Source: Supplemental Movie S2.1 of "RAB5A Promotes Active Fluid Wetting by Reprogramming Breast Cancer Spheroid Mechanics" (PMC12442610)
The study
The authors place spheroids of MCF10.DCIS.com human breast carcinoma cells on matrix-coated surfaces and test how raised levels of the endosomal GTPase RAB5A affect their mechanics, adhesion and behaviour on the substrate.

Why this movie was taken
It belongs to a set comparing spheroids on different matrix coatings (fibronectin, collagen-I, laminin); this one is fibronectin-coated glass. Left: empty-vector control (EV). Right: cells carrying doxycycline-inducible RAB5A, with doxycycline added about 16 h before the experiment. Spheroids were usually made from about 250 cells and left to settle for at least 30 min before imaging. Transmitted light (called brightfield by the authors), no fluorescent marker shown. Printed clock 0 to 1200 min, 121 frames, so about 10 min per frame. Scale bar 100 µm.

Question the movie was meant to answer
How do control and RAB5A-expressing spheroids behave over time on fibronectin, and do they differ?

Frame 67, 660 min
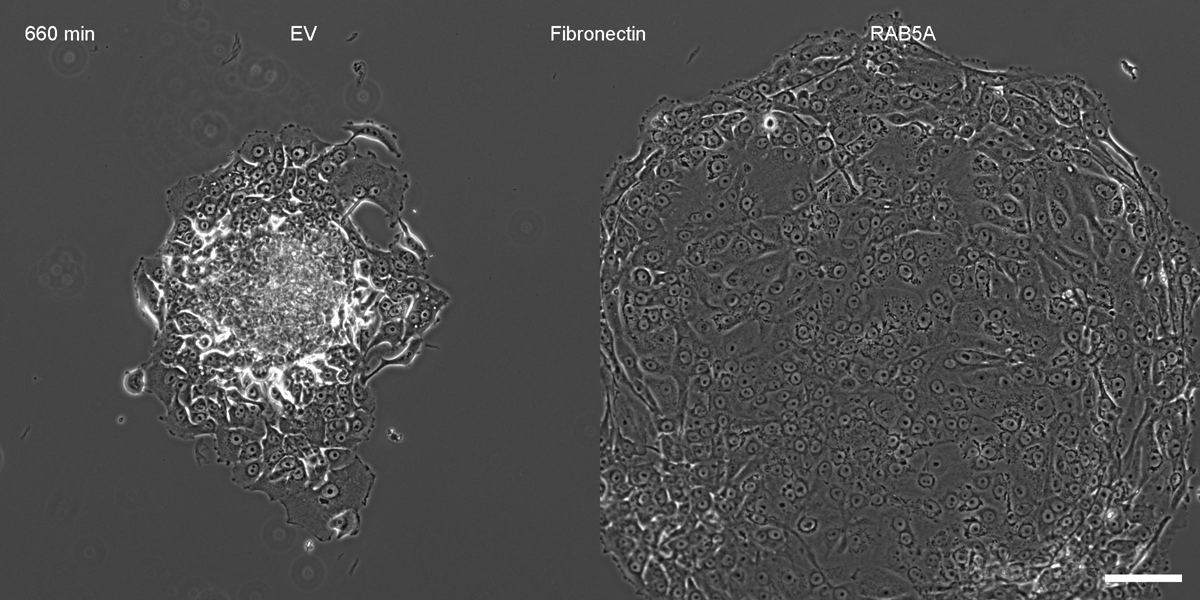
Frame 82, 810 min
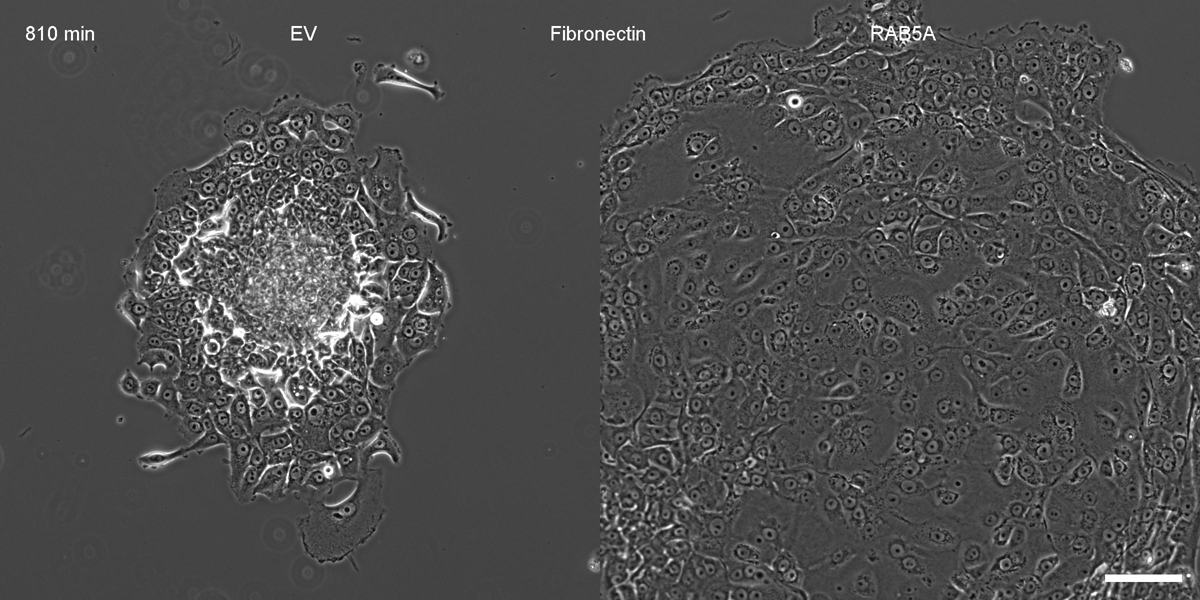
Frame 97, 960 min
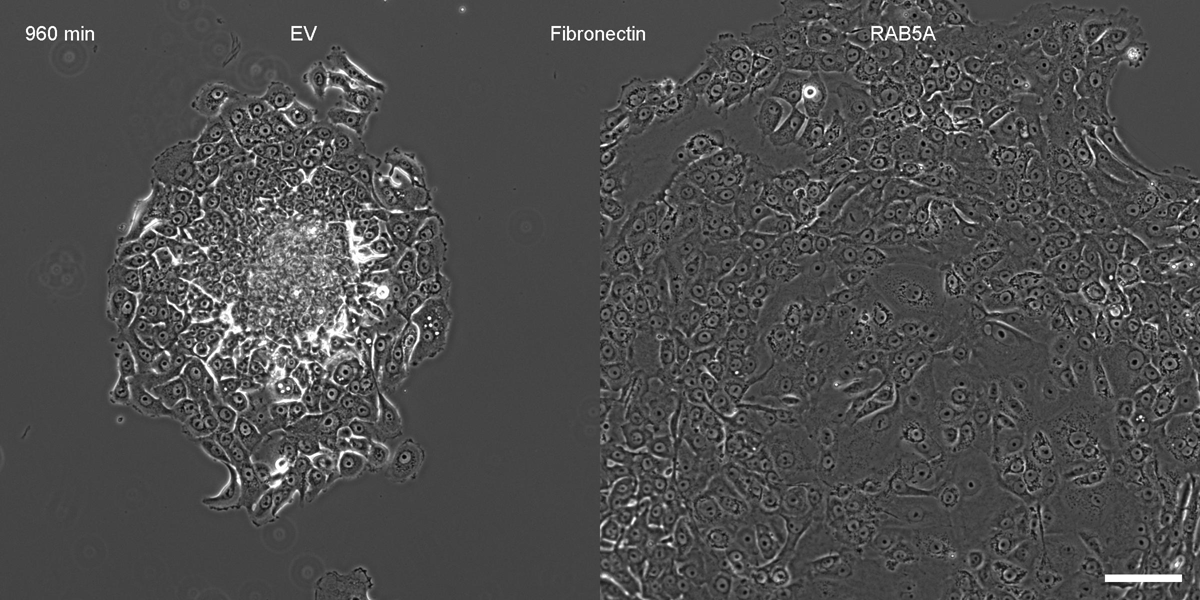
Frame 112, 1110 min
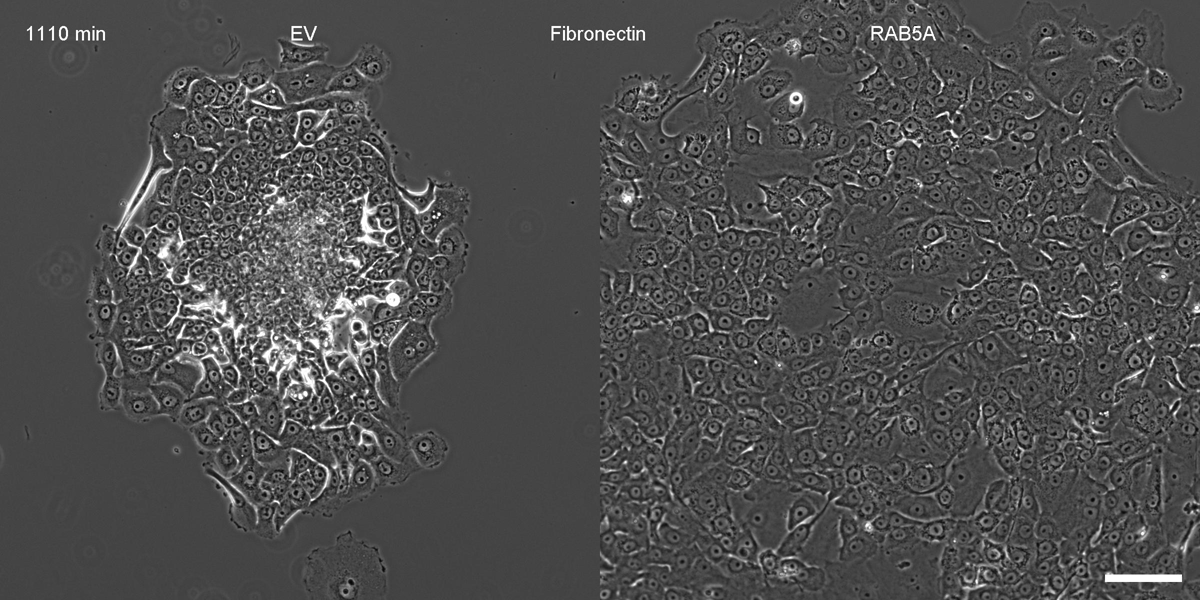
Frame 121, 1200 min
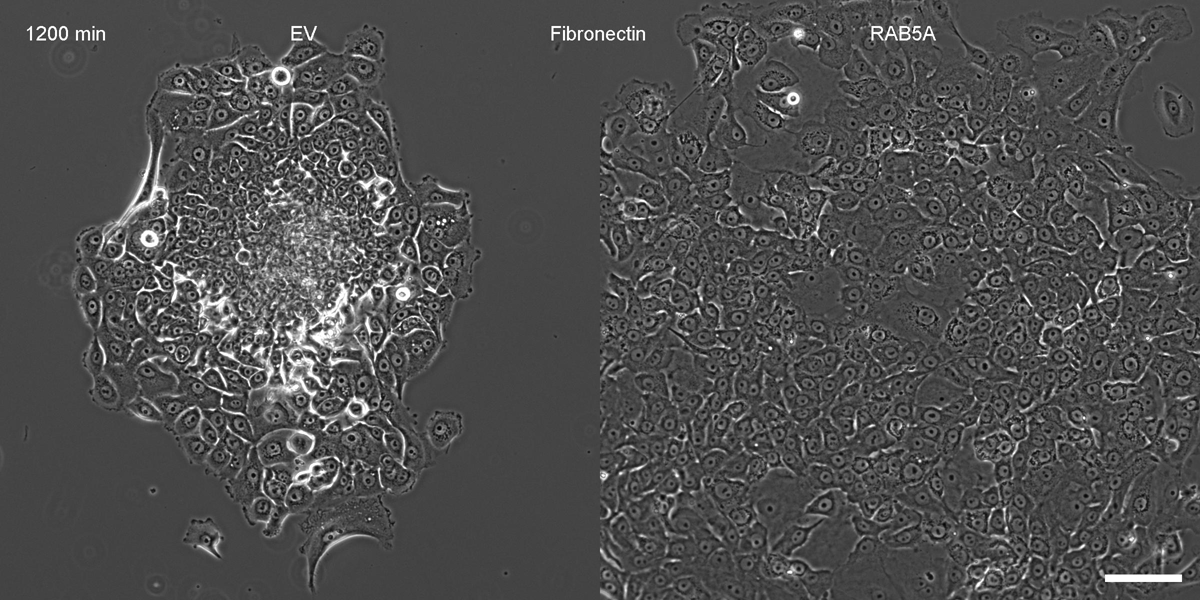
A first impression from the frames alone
The RAB5A sheet may overshoot and then pull back: inward drift, denser interior, brighter cell borders and rim gaps appear together. Seen: outward drift fades by about 900 min, then weakly reverses; the close-up interior is sparse at 890-960 and crowded by 1110-1200, while cell borders become brighter and gaps open near the upper-left rim. Brighter borders suggest taller cells. A rough estimate: a drift of up to 0.2 µm/min for 240 min moves cells about 48 µm, enough to raise density in the roughly 430 µm close-up by about 1.6 to 1.7 times at most, so inflow could account for much of the refill. Inference: contractility may catch up with traction, an early step toward dewetting, rather than simple density levelling. Rising junction maturation, division or exhausted medium are alternatives.

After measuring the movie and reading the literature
Spread tumour sheet drifts back and thickens inside
In two of two fibronectin movies, but not in the one collagen movie, the sheet formed by a RAB5A-expressing tumour-cell cluster stopped stretching after about 11 to 15 hours and its visible cells drifted together; in the one sheet counted, the middle became about a quarter denser, for a reason that is not established.

First, what is missing. Flow was not measured in the control, mitoses were not counted, and density was counted in one box of one sheet by one unblinded annotator. Height, tension and most of the outer edge are not visible. The cause is therefore untested.

A spheroid of RAB5A-expressing breast carcinoma cells on fibronectin flattens into a sheet within hours. The first reader suspected that after about 900 min the sheet pulls back, perhaps an early step toward dewetting.

The drift is real. Tracking image texture gives strong expansion until about 600 min, a fade, then a change of sign. Divergence is near zero at frames 89-96 and -0.071±0.020 per hour at 105-112, when a quarter of the field moved outward against 97% earlier. Inflow was similar on all four sides, 4-6 µm/h, which stage drift cannot mimic. Nuclei in a fixed central box rose from 76 to 94, a factor of 1.24. Patches carried by the flow shrank to 0.78 of their area, predicting 1.28. Inflow is thus enough to explain the denser interior; the suggested 1.6-1.7 is too high. Borders brighten, but contrast also rises in the control.

The dewetting reading is weaker. The upper-right rim advances while the interior converges; at the upper left free area fell, then rose slightly after frame 101. Two holes opened near the rim; the first closed within about 90 min and the second left a tether. They show local tension or fragility, not a receding sheet.

Convergence appears in 2 of 2 fibronectin sheets, this one and S1.1, where it came earlier and faded. It is absent in the one collagen sheet, where motion becomes random. This cannot establish a matrix effect.

I favour relaxation after over-thinning, at about even odds: stretched cells recoil and crowded outer bands refill the sparse centre. Collision with spheroids outside the field is the main rival, since neighbours appear in other movies. Myosin-driven contraction is possible: blebbistatin-treated RAB5A spheroids keep somewhat higher outward order late, but n=2 and their wetting is delayed.

The source paper already states that movement becomes 'random or inward-directed', and its averaged order parameter looks random by 17-20 h, which speaks against a strong general pull-back. Its wetting-area plot, Fig. S1c, was not among the pages I could view. What this adds is net convergence in two fibronectin sheets and, in one, a density rise that inflow can explain. A wider field with labelled nuclei, height and traction would separate recoil, collision and contraction.

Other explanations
1) Myosin-driven contraction, early dewetting (20%). For: convergence in 2 of 2 fibronectin sheets, two holes, one with a tether, upper-left free area rising after frame 101. In Fig. S3 RAB5A + blebbistatin keeps a somewhat higher outward order parameter late (about 0.77 vs 0.71 at 15 h, read from the plot; n=2): weak, since the drug also delays wetting. Against: upper-right rim advances, the first hole reseals, S1.1 convergence fades, collagen 0 of 1.
2) Off-field neighbours blocking and pushing back (25%). For: neighbours enter the collagen and laminin fields. Against: inflow nearly equal on four sides including the top, where a free edge is visible; no neighbouring sheet in the lower-right corner before the edge left view. Not excluded.
3) Division alone (<5%). Against: inflow alone predicts x1.28. Division balanced by loss remains possible, as mitoses were not counted.
4) Stage drift, focus or splice (<3%). Drift cannot give four-sided inflow; background noise steady apart from one frame.
5) Medium exhaustion or waning RAB5A: not testable.

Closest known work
PMC12442610 (source, opened) is nearest: same cells, same late shift to random or inward motion. Left as new: net convergence as a divergence, in 2 fibronectin sheets, and a density rise in 1. PMC11908352 (opened by keyword passages): IRSp53 loss speeds wetting of the same MCF10.DCIS.com line, with a tension/viscosity model and myosin perturbation; the passages returned showed no late pull-back. PMC13494834 (abstract opening only): released epithelial monolayers converge to a common final size and density; similar idea, no spheroid rebound. PMC8786814 (abstract only): active polar fluid model, traction against contractility. PMC13404738 (abstract only): tissue-wide extension-contraction in gap closure. The classic epithelial active-wetting paper, recalled from memory, was not found by my search.

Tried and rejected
A trained nucleus detector, tested leaving one frame out, over-counted in textured frames (at one threshold 89 vs 76, 88 vs 81, 141 vs 94), so only hand annotations are used. A travelling inward wave was sought in the radial kymograph and not seen. S1.2 cannot be used for flow because tracks accumulate. Edge retraction was sought: absent at upper right, slight at upper left after frame 101. EV flow was not measured and mitoses were not counted.

